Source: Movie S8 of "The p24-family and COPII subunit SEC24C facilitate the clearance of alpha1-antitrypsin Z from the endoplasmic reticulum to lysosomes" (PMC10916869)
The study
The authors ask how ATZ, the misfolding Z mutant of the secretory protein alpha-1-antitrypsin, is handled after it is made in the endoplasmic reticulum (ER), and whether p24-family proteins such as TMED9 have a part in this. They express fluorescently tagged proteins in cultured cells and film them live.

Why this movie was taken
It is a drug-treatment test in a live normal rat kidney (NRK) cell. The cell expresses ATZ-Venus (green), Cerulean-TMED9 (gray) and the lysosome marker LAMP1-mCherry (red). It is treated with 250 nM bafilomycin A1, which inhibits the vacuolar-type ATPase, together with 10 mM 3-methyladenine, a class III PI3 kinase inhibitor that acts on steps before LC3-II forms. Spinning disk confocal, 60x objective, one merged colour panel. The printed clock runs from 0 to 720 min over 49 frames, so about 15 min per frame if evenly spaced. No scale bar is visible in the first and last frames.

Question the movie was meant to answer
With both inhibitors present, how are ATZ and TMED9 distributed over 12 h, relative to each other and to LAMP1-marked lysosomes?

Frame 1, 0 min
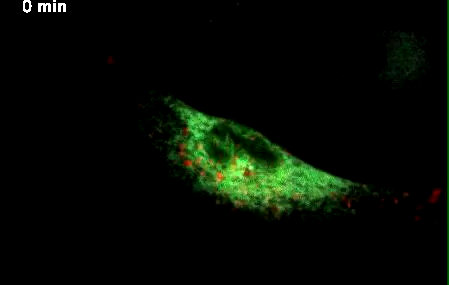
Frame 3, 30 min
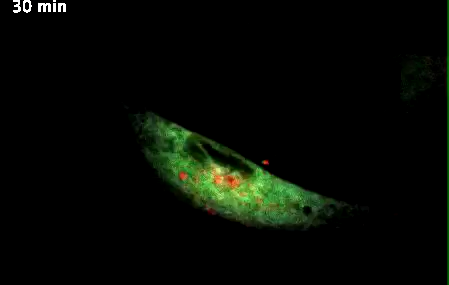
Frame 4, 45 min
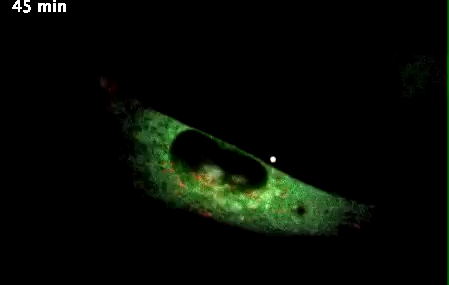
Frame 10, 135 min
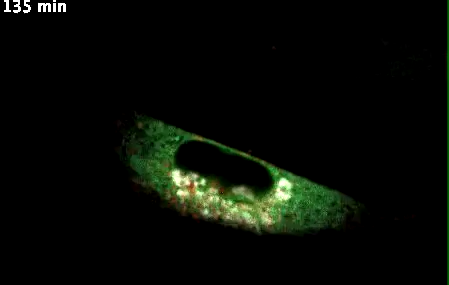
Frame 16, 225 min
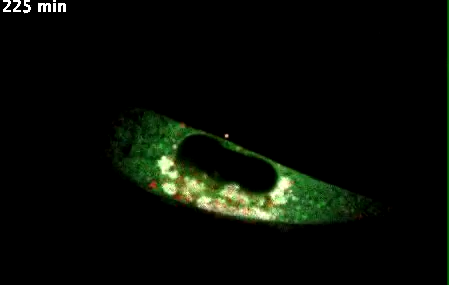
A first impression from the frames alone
TMED9 leaves the outer ER for juxtanuclear bodies hours before ATZ shows any preference for them. Seen: TMED9 is spread with ATZ at 45 min. It stands out as separate bodies from 60-75 min and forms a dense crescent by 135-195 min, while ATZ still fills the outer ER. My notes record outer TMED9 falling by about a third by 135 min, with ATZ there hardly changed. Established: p24 proteins cycle between ER and Golgi. Inference: the drugs shift the cycling of the receptor itself (retrieval from Golgi or ER-Golgi intermediate membranes blocked, for example by a pH effect), rather than ATZ pulling TMED9 there. A stable ATZ-TMED9 complex would be expected to move together, so most ATZ is probably not tightly bound to TMED9 early on.

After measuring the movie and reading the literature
Cargo receptor gathers near nucleus before its cargo
In the one drug-treated cell filmed, the cargo receptor TMED9 thins out in the outer endoplasmic reticulum and builds up in bodies beside the nucleus over about three hours, while the bulk of its misfolded cargo does not follow until some hours later.

In the one cell filmed with both drugs (1 of 1), TMED9 and ATZ start together across the ER and then part. No vehicle, 3-MA-alone or Golgi-marker movie exists, so the cause cannot be tested.

Because the movie is a merge, gray TMED9 also brightens green, and ATZ seems to join the white bodies at once. Subtracting blue from green removes this: ATZ stays nearly smooth while TMED9 breaks into bright juxtanuclear bodies. From 45-75 to 180-210 min TMED9 in the outer arms falls to 0.63 and 0.68; ATZ in the same pixels is 0.99 and 1.20. Centrally TMED9 rises 1.55-fold. Four region definitions give TMED9 0.51-0.70 and ATZ 0.96-1.22. The fall is mostly 15-25% by 135 min, so the first reader's 'third' came somewhat later.

'Before ATZ shows any preference' is too strong. ATZ is mildly enriched over the early bodies (1.06-1.18), drops to 0.98-1.02 at 180-210 min, and recovers to 1.12-1.16 only at 360-390 min; it becomes strongly perinuclear by 465 min. So ATZ gains further preference hours after TMED9, but some early association is not excluded. Clipped pixels (14-23% of body area) could hide more.

Focus is the main hazard. Frames 1-3 lie in another plane, so the first appearance of bodies cannot be timed. After that the nuclear section is steady to frame 15, and two channels in one plane diverge, which focus or thickness hardly explain. Bleaching cannot brighten bodies; total TMED9 rises 21%, so transfer is not shown to be closed.

With bafilomycin alone, 0 of 3 movies show it clearly; p24 is already juxtanuclear at time zero, and S5 is ambiguous. This cell may simply be returning to the usual pattern. Retrieval block and pH effect are inference. Bulk ATZ not following argues against most ATZ travelling with TMED9, but not against a small bound fraction; TMED9 pulls down ATZ.

The source paper shows 0 h and 12 h of this cell and overnight ERGIC53 overlap, and concludes that the proteins traffic together. The order was not found there. The nearest opened precedent moves CER-TMED9 from ER to Golgi in NRK cells with BRD4780 and notes that p24 cycling is normally not cargo-directed (PMC12052135). What is left as new is the order of arrival, in one cell: a new case of a known kind.

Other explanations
1. Spontaneous recovery, no drug cause: the cell starts with TMED9 unusually spread and returns to the juxtanuclear pattern that untreated cells (Fig 3A/B) and S5-S7 have at 0 min. About 25%. For: the odd state is the starting one. Against: nothing direct; vehicle movie missing. It is compatible with cargo-independent movement.
2. Stoichiometry: a small TMED9-bound ATZ fraction does move but is lost in the bulk pool. About 35-40%, as an addition to the best explanation. For: CER-TMED9 pulls down ATZ (Fig 3C, n=1); early body/ring ATZ 1.06-1.18; clipped cores. Against: ATZ contrast falls while TMED9 contrast rises to 210 min.
3. Refocusing: about 7% as a full explanation. For: a real plane jump over frames 2-4. Against: frames 6-15 have a steady nuclear section, and ATZ in the same plane does not fall.
4. Cerulean bleaching or display black level: about 3%. For: later TMED9 decline after frame 22. Against: the central and total rise before that.
5. New TMED9 synthesis filling the Golgi: about 5% alone. For: total up 21%. Against: does not explain outer loss.

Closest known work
Nearest, opened: PMC12052135 (PLoS Biol 2025). Same construct (CER-TMED9) and cell line (NRK): BRD4780 shifts TMED9 from ER to Golgi within 30 min (GM130 Pearson r 0.589 to 0.739); under thapsigargin TMED9 stays while YFP-PrP* moves; cites that p24 cycling is normally not directed by cargo binding. Same: TMED9 position uncoupled from a misfolded cargo. Differs: drug, cargo, speed. Left as new: only the order of TMED9 and ATZ in BafA1+3-MA, in one cell.

PMC10916869 (source, opened): endpoint co-accumulation, not order.
PMC11414720 (opened): TMED9 oligomers favour COPI and entrap misfolded cargo; no such time course in the passages read.
PMC9888432 (opened): review; GOLD-domain dimerisation depends on pH in vitro, a lead only.
PMC4270069 (abstract only): PI3K and COPII at the ERGIC.
A 1998 report on bafilomycin and retrograde transport is from memory; a check did not find it.

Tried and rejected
Automatic nuclear-hole regions failed in several frames (4, 5, 16, 33 on) and were replaced by arms along the cell axis, then varied four ways. Went against the reading: a fixed right-arm mean showed almost no TMED9 fall by 135 min (44.7 to 47.1; probably bodies entering it, not proven; 37.5 by frame 14); ATZ is mildly enriched over the early bodies; total TMED9 rises, so transfer is not closed; S5 arms give an ambiguous partial fall under bafilomycin alone; Fig 3F display suggests less outer depletion at 12 h than the movie. Corrected: an earlier 'half the body pixels clipped' was a dilated mask; truly clipped pixels are 14-23%. Frames 1-3 rejected as baseline (plane change). TMED9 decline after frame 22 not interpreted (nuclear/plane shift, possible bleaching).

